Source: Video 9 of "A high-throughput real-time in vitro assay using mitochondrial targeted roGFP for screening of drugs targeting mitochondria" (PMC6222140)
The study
The authors make human cancer cell lines that stably express a redox-sensitive GFP in mitochondria (mt-roGFP), and test it as a live-cell sensor for compounds that damage mitochondria.

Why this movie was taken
It follows two mitochondrial readouts in the same U2OS osteosarcoma cells at short intervals after a compound is added. Videos 8 and 9 share one caption, "CCCP and Valinomycin respectively"; by order this should be valinomycin, but no label confirms it. mt-roGFP is excited at 405 and 488 nm; oxidation raises the 405/488 ratio. TMRM (red, 10 nM kept in the medium) reports mitochondrial membrane potential. Confocal imaging, three panels, apparently: left, green roGFP signal overlaid on transmitted light (possibly with other channels merged); middle, TMRM; right, pseudocoloured roGFP ratio, with no colour key shown. One frame every 2 min for about 2 h; printed clock 00:00 to about 01:58 (h:min). Scale bar value not readable.

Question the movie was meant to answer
Do TMRM signal and mt-roGFP ratio change after the compound is added, and if so when, and how do the two relate in time within the same cells?

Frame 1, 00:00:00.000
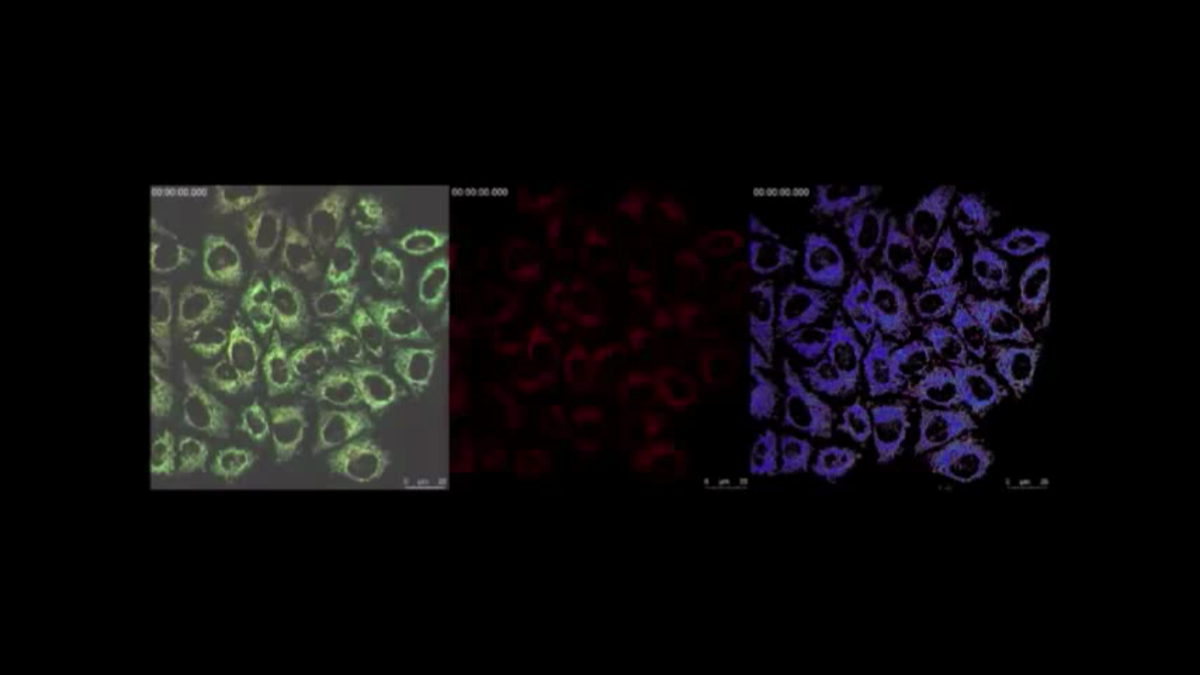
These U2OS cells run a dense mitochondrial network packed around each nucleus: mt-roGFP fills perinuclear cytoplasm, thins toward the cell edges and leaves the nuclei dark. In working mitochondria, the respiratory chain pumps protons out of the matrix, making it electrically negative and powering ATP synthesis. TMRM, a permeant cation, accumulates according to that voltage. roGFP instead reports matrix thiol balance: in other work its disulfide equilibrates largely with glutathione through glutaredoxins, while NADPH-dependent reductases keep that pool reduced.

Valinomycin, the probable compound here, carries K⁺ down its electrochemical gradient into the matrix. This should collapse the voltage and can swell the matrix, whereas CCCP carries protons. The experiment asks whether redox balance shifts with the potential, later, or not at all.

At this first time point, the cells are spread and their mitochondria hold some TMRM in perinuclear zones, so they probably retain potential. The signal is faint and uneven between cells, which could reflect the low 10 nM dye, incomplete loading, or depolarisation already begun if the compound is present. The roGFP ratio is fairly uniform, with modest differences within and between cells; this is probably a mostly reduced matrix, but without a colour key its redox state remains unproven.

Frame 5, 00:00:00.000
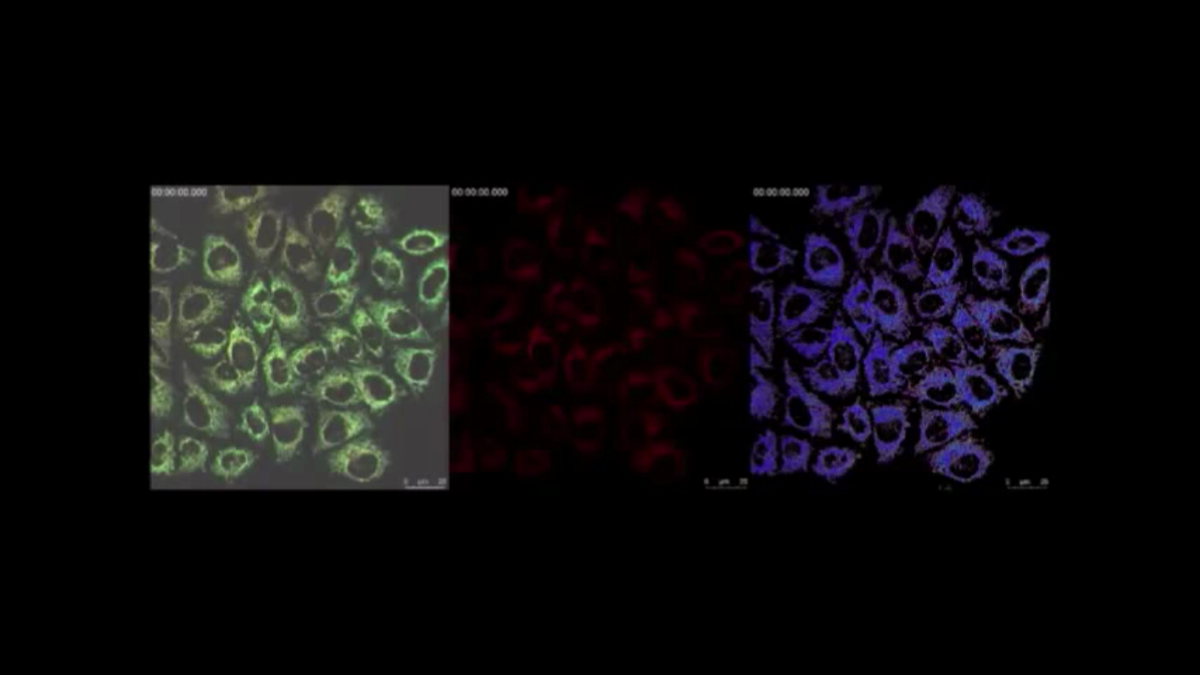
The cells show no change in mitochondrial potential, matrix redox state or network shape here, and none could be expected: the clock still reads 00:00, so this is the same time point held on screen. The identical mitochondrial networks and cell outlines fit that reading, and the slight differences in faint TMRM texture are no larger than video compression would give.

This stretch therefore cannot show that the mitochondria resist the compound or hold a steady voltage. It only fixes the starting state: cells with weak, uneven perinuclear TMRM and a fairly uniform mt-roGFP ratio. Because that TMRM signal starts so low, a later loss of potential may be hard to see by eye, whereas a rise in matrix oxidation should stand out more clearly against the even ratio.

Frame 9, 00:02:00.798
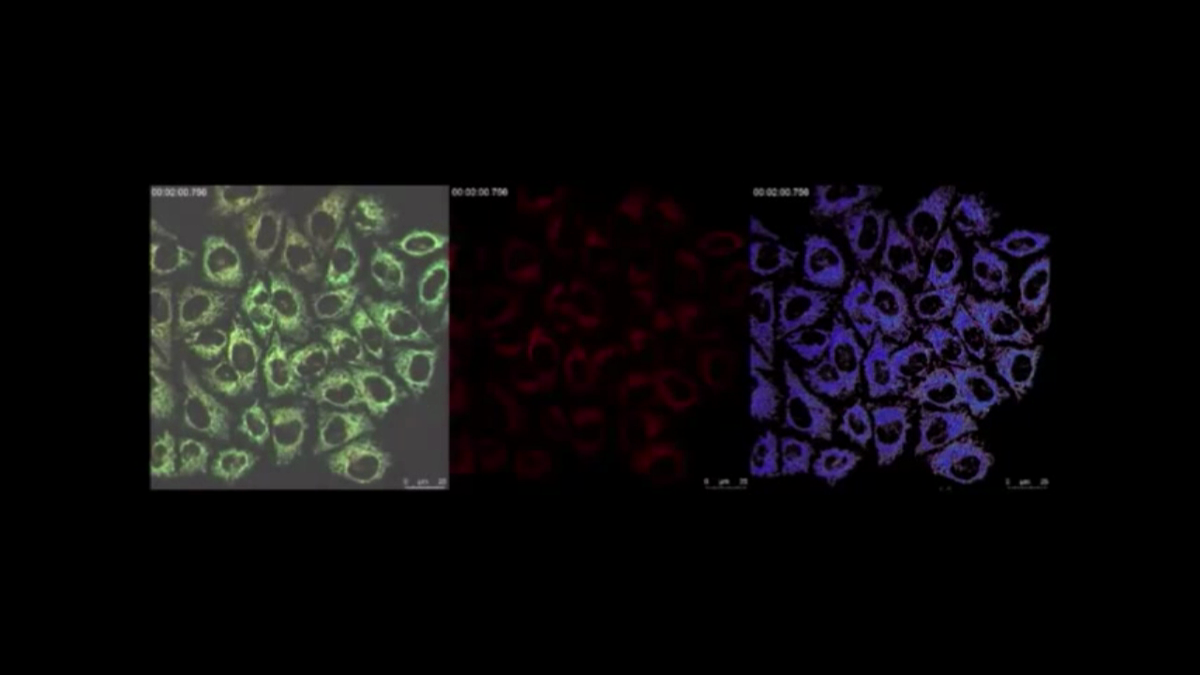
Over the first real two minutes, the cells hold both mitochondrial voltage and matrix redox state about where they were. TMRM stays in the same perinuclear zones, faint but without a clear fall. The mt-roGFP ratio keeps its mostly even pattern, including the slightly different cells toward the open edge of the group. The network still reaches from the nuclear rim into the thin cytoplasm, with no evident fragmentation or swelling at this resolution.

This does not rule out an early effect. Valinomycin can move K⁺ across isolated mitochondria within seconds to minutes, but in whole cells it must first spread through the medium and partition into membranes, and TMRM released from the matrix then needs time to leave across the plasma membrane. So the compound may not have acted yet, or part of the voltage may already have been lost before the first image. No order between depolarisation and oxidation can be read yet.

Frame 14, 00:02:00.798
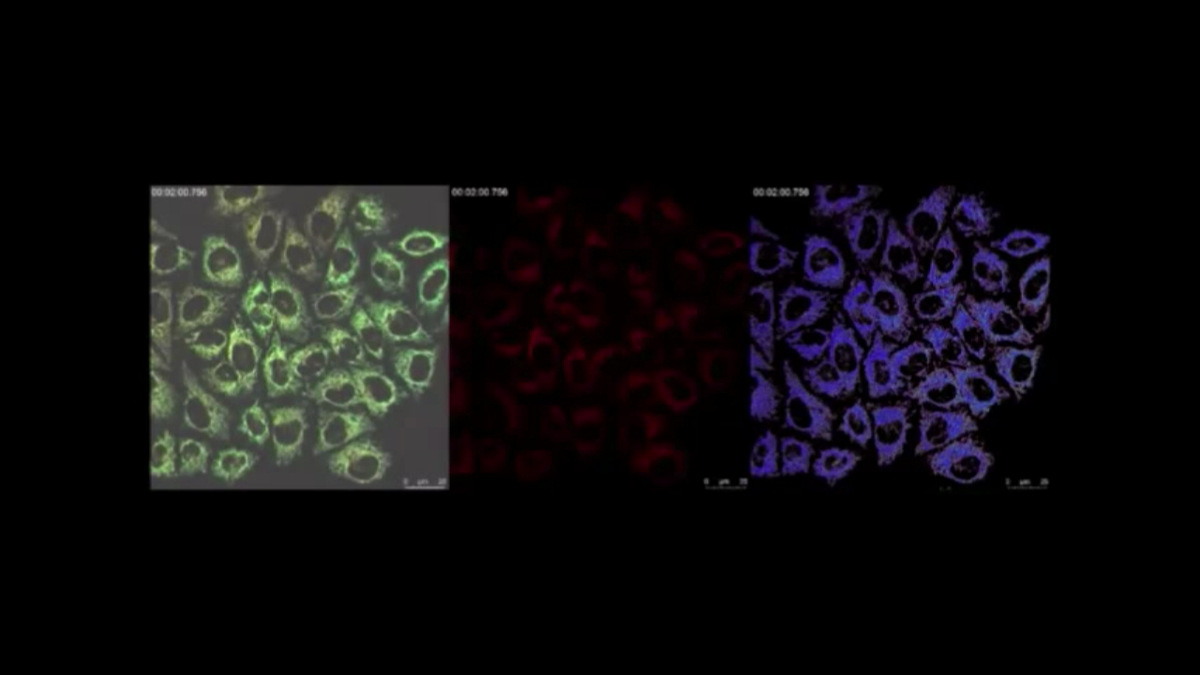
The mitochondria have had no time to change: the clock still reads two minutes, so this is the same time point held on screen. The TMRM zones and roGFP ratio pattern match, and the slight softening is compression. It adds no evidence that the cells are resisting the compound.

The held view does show how the two sensors differ at this early stage. The cells vary clearly in mt-roGFP brightness, with several dimmer ones along one side of the group, probably because they express less sensor or lie at a different focal depth. Yet their ratio stays close to that of brighter neighbours, as expected when both excitations scale together with sensor amount. A few cells carry a slightly different ratio in one patch beside the nucleus, which could be a local redox difference or uneven background. TMRM has no such internal correction, so its cell-to-cell differences may mix voltage with dye loading, mitochondrial mass and focus.

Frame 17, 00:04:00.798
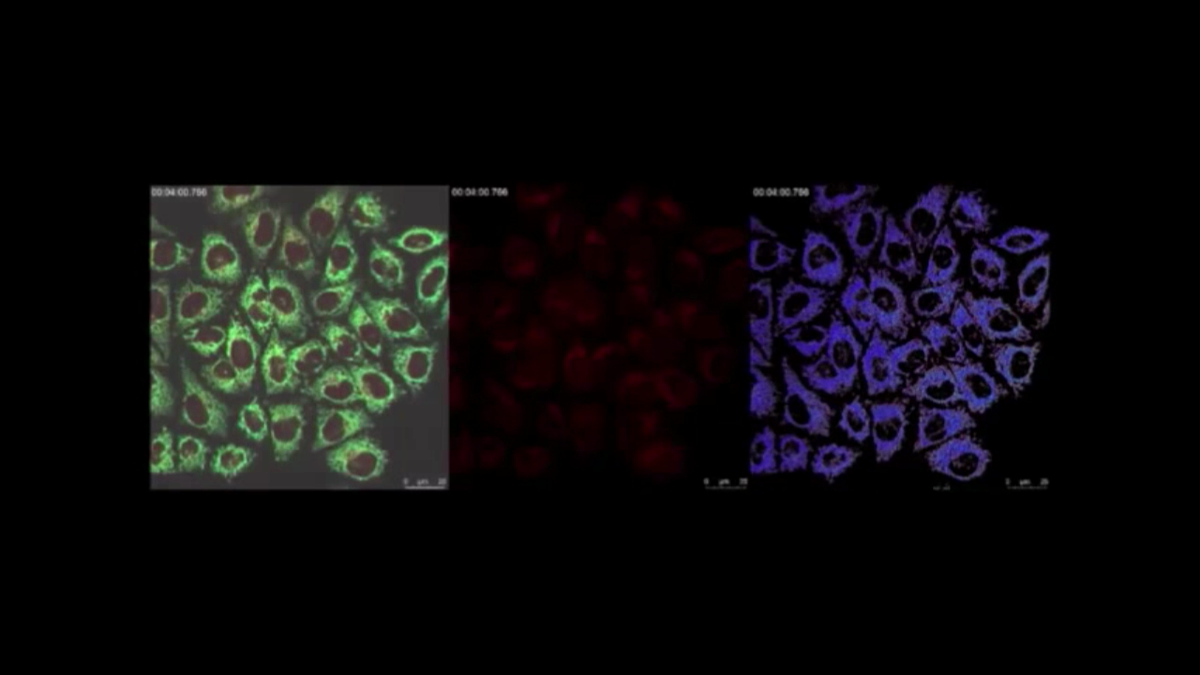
The mitochondria lose much of their membrane potential in these two minutes, and TMRM escapes from the matrix into the rest of the cell. The brightest perinuclear zones dim a little, while the nuclei, dark until now, brighten almost threefold until most nearly match the cytoplasm around them. In the overlay, the mitochondria lose much of their TMRM contribution, leaving mainly mt-roGFP. This movement between compartments is hard to explain by focus or display scaling alone. If this is valinomycin, K⁺ entering the matrix has probably cancelled the negative charge that held the dye there. The freed cation spreads through the cytosol and enters nuclei through their pores. The summed TMRM signal has not fallen, so nearly all the dye is still in the cells, probably held for now by the plasma membrane potential.

Matrix thiols have not visibly followed: the mt-roGFP ratio keeps its pattern in the same cells. Voltage loss therefore comes before any clear oxidation. The network shows no obvious swelling or fragmentation. I had expected depolarisation to be hard to see, but the dye's relocation reveals it.

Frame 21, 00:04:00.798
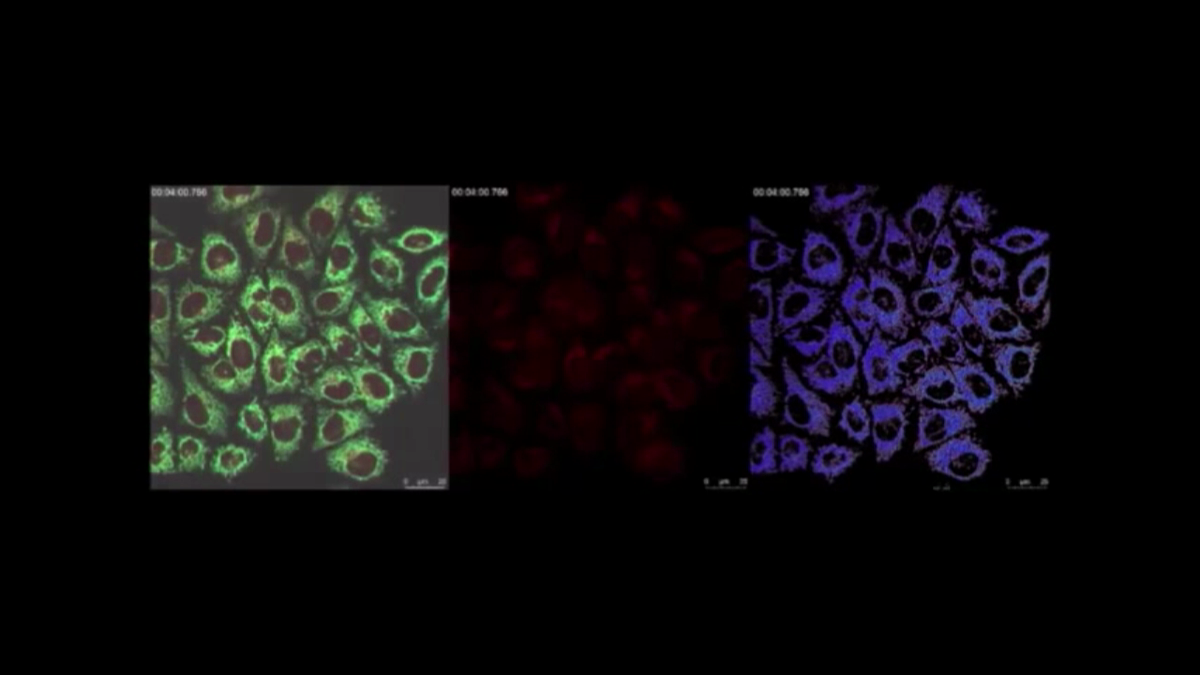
The mitochondria make no further move here: the clock still reads four minutes, so this is the same time point held on screen, and it says nothing about how fast depolarisation continues.

The held view does show that TMRM has not redistributed equally everywhere. Many cells now carry a diffuse signal across the cell body, nucleus included, as expected once the matrix no longer traps the dye. A substantial minority, about a dozen cells, keep a brighter crescent against one side of the nucleus. Mitochondria there may still hold some voltage or be releasing dye more slowly, but densely packed mitochondria or a thicker part of the cell could give the same crescent, so the loss is best called substantial rather than proven complete.

The mt-roGFP ratio is not obviously different in cells with crescents from those without, so at this stage matrix redox does not visibly track how much dye the mitochondria have released.

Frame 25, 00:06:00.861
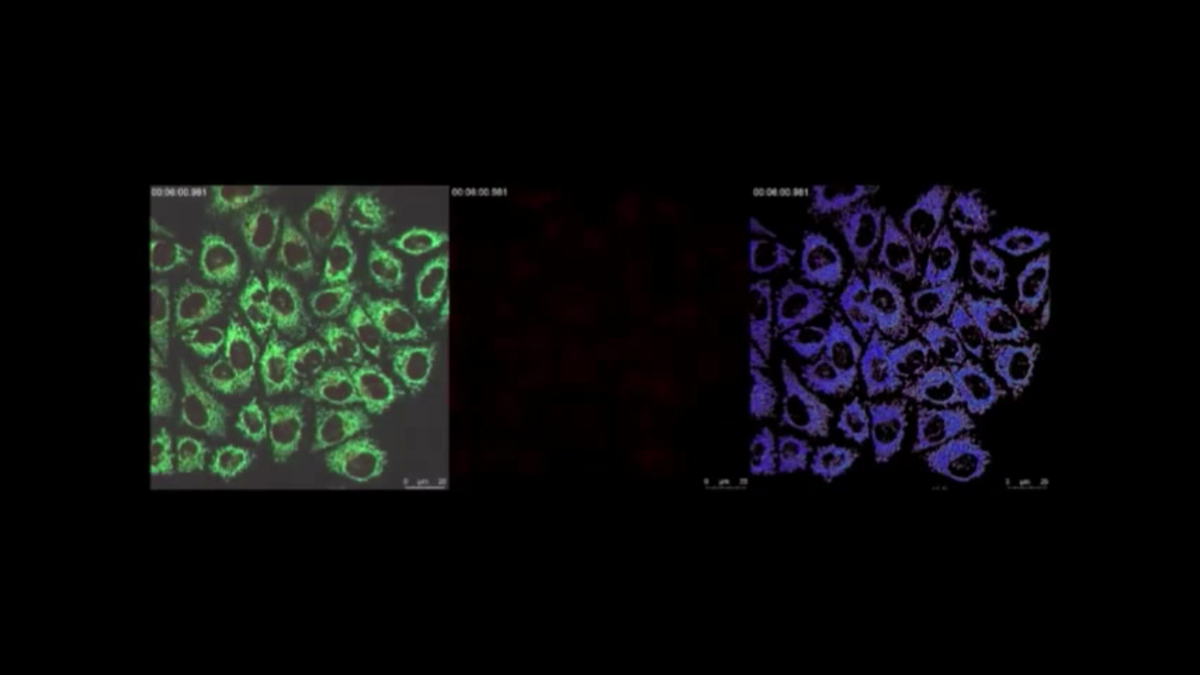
The cells now lose much of the TMRM that their mitochondria had released. The summed signal falls to about 40% of its level two minutes earlier, and what remains is faint and spread evenly, as strong over nuclei as around them, so the brighter crescents have largely gone. Release into the cytosol came first; the freed cation is now probably crossing the plasma membrane into the medium, because the matrix no longer acts as a sink. The remaining dye fits a plasma membrane that still holds some voltage: in other cells valinomycin sets that membrane close to the K⁺ equilibrium potential while discharging mitochondria [PMC4942067]. Focus loss is unlikely because the mt-roGFP network stays sharp, and bleaching would not explain such an abrupt fall.

Any voltage that the crescents reflected was therefore short-lived, though a thicker region losing dye would fade the same way. The mt-roGFP ratio has moved at most slightly, by a small and similar step in nearly all cells that could be the first sign of a redox change or a display effect. The network has not visibly swollen or fragmented, so loss of potential has not by itself produced prompt, obvious matrix oxidation.

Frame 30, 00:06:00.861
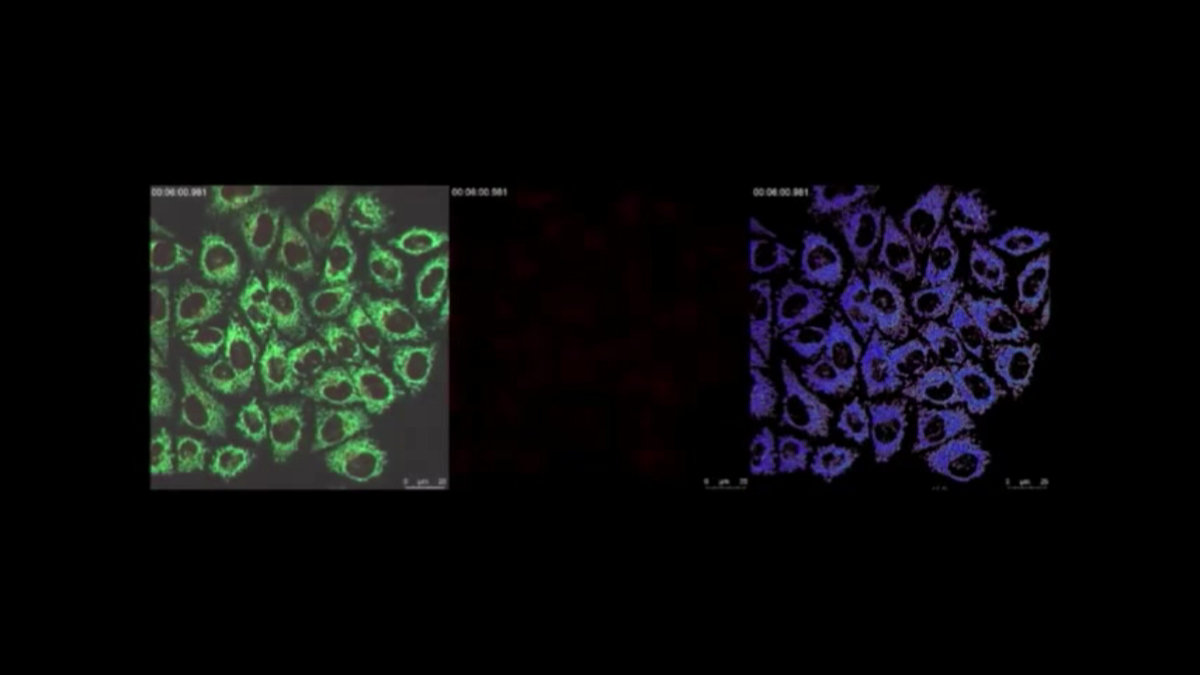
The mitochondria make no further move: the clock still reads six minutes, so this is the same time point held on screen, and it cannot show whether dye is still leaving.

The held view does show what stays behind. A weak, diffuse TMRM signal remains over most cell bodies, about 40% of the starting level, and it is no stronger over perinuclear mitochondria than over nuclei. This is probably TMRM on its way out, or still held in cytosol and nucleoplasm by the plasma membrane potential. The even spread leaves little room for charged mitochondria, although compression has blurred it too much to exclude a few.

The mt-roGFP, by contrast, stays in the mitochondrial network. Importing a matrix protein needs membrane potential, but a folded protein already inside does not leak out when that potential falls, so the sensor can go on reporting from depolarised mitochondria. Its retention also argues against widespread rupture of the inner membrane. The ratio remains without a large cell-wide shift at this time point.

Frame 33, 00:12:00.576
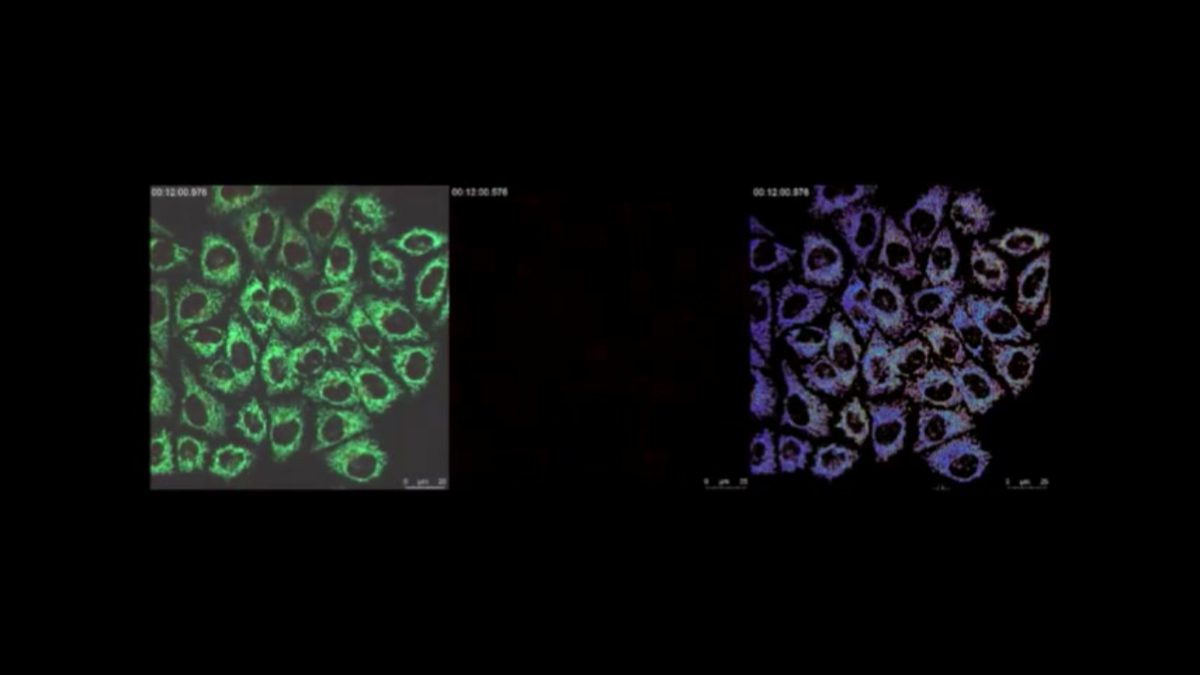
The mitochondria now clearly shift their matrix redox state, minutes after losing potential. Between six and twelve minutes the mt-roGFP ratio leaves its even baseline, a little in nearly every cell and strongly in many. This is probably oxidation, although without a colour key the direction is inferred. TMRM has meanwhile faded to almost nothing, so the voltage shows no visible recovery.

One plausible link is NADPH. The transhydrogenase of the inner membrane uses proton-motive force to make it, and glutathione reductase needs it to keep glutathione reduced. Losing the voltage weakens that force, though valinomycin can leave or enlarge its pH component; faster respiration would also drain NADH. Disulfides could then build up gradually. Extra peroxide is a weaker candidate, since valinomycin and CCCP lowered reactive oxygen production in isolated heart mitochondria [PMC3849260], but whole cells may differ.

The cells do not respond together: some in the middle and along the open edge have shifted strongly, while several on the opposite side have moved much less, and close neighbours differ. They may vary in antioxidant reserve. The network keeps its general layout, so the shift does not need gross mitochondrial collapse.

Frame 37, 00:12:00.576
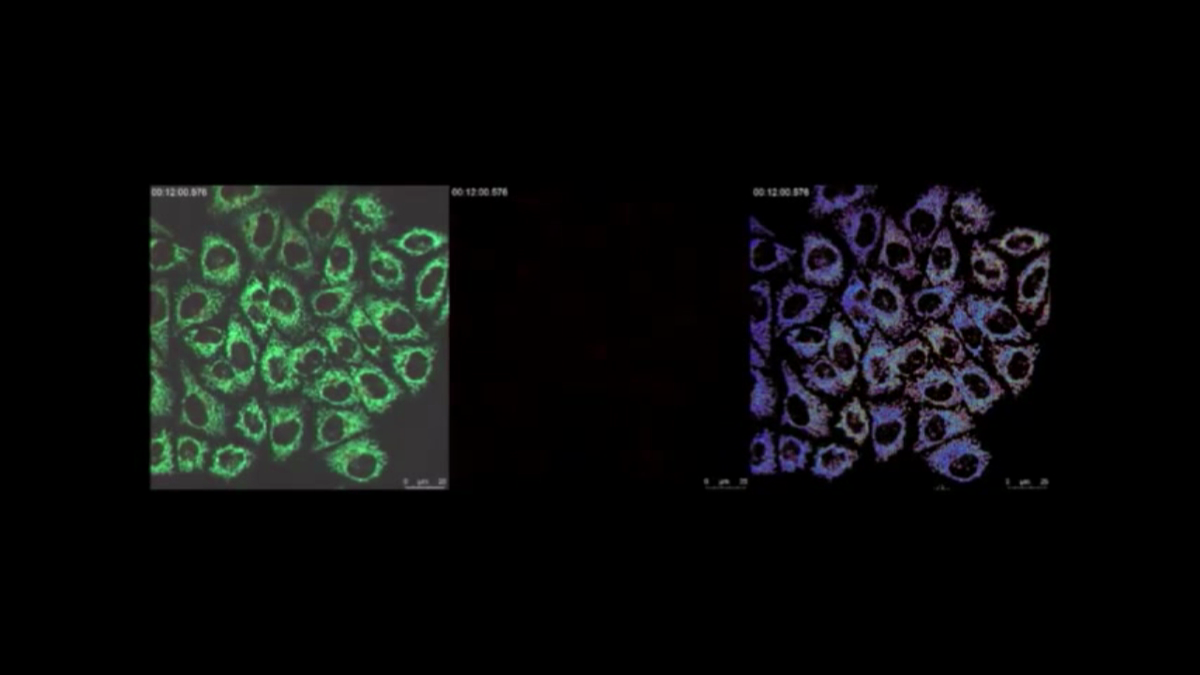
The mitochondria make no further move: the clock still reads twelve minutes, so this is the same time point held on screen, and it cannot show whether the redox shift is continuing.

The held view does show that the shift is uneven within single cells. In several, mitochondria packed at one side of the nucleus have a more altered mt-roGFP ratio than those elsewhere in the same cytoplasm. Matrices that are not fused into one continuous network can hold different glutathione and NADPH states, so each may oxidise at its own pace, though out-of-focus light in thick regions could add to this. The scattered extreme values along thin cell margins are less trustworthy, because weak sensor signal makes a ratio noisy.

One caution on my last note: cells toward the open edge already differed slightly at two minutes, so part of their apparently strong response may be a different starting state or uneven illumination.

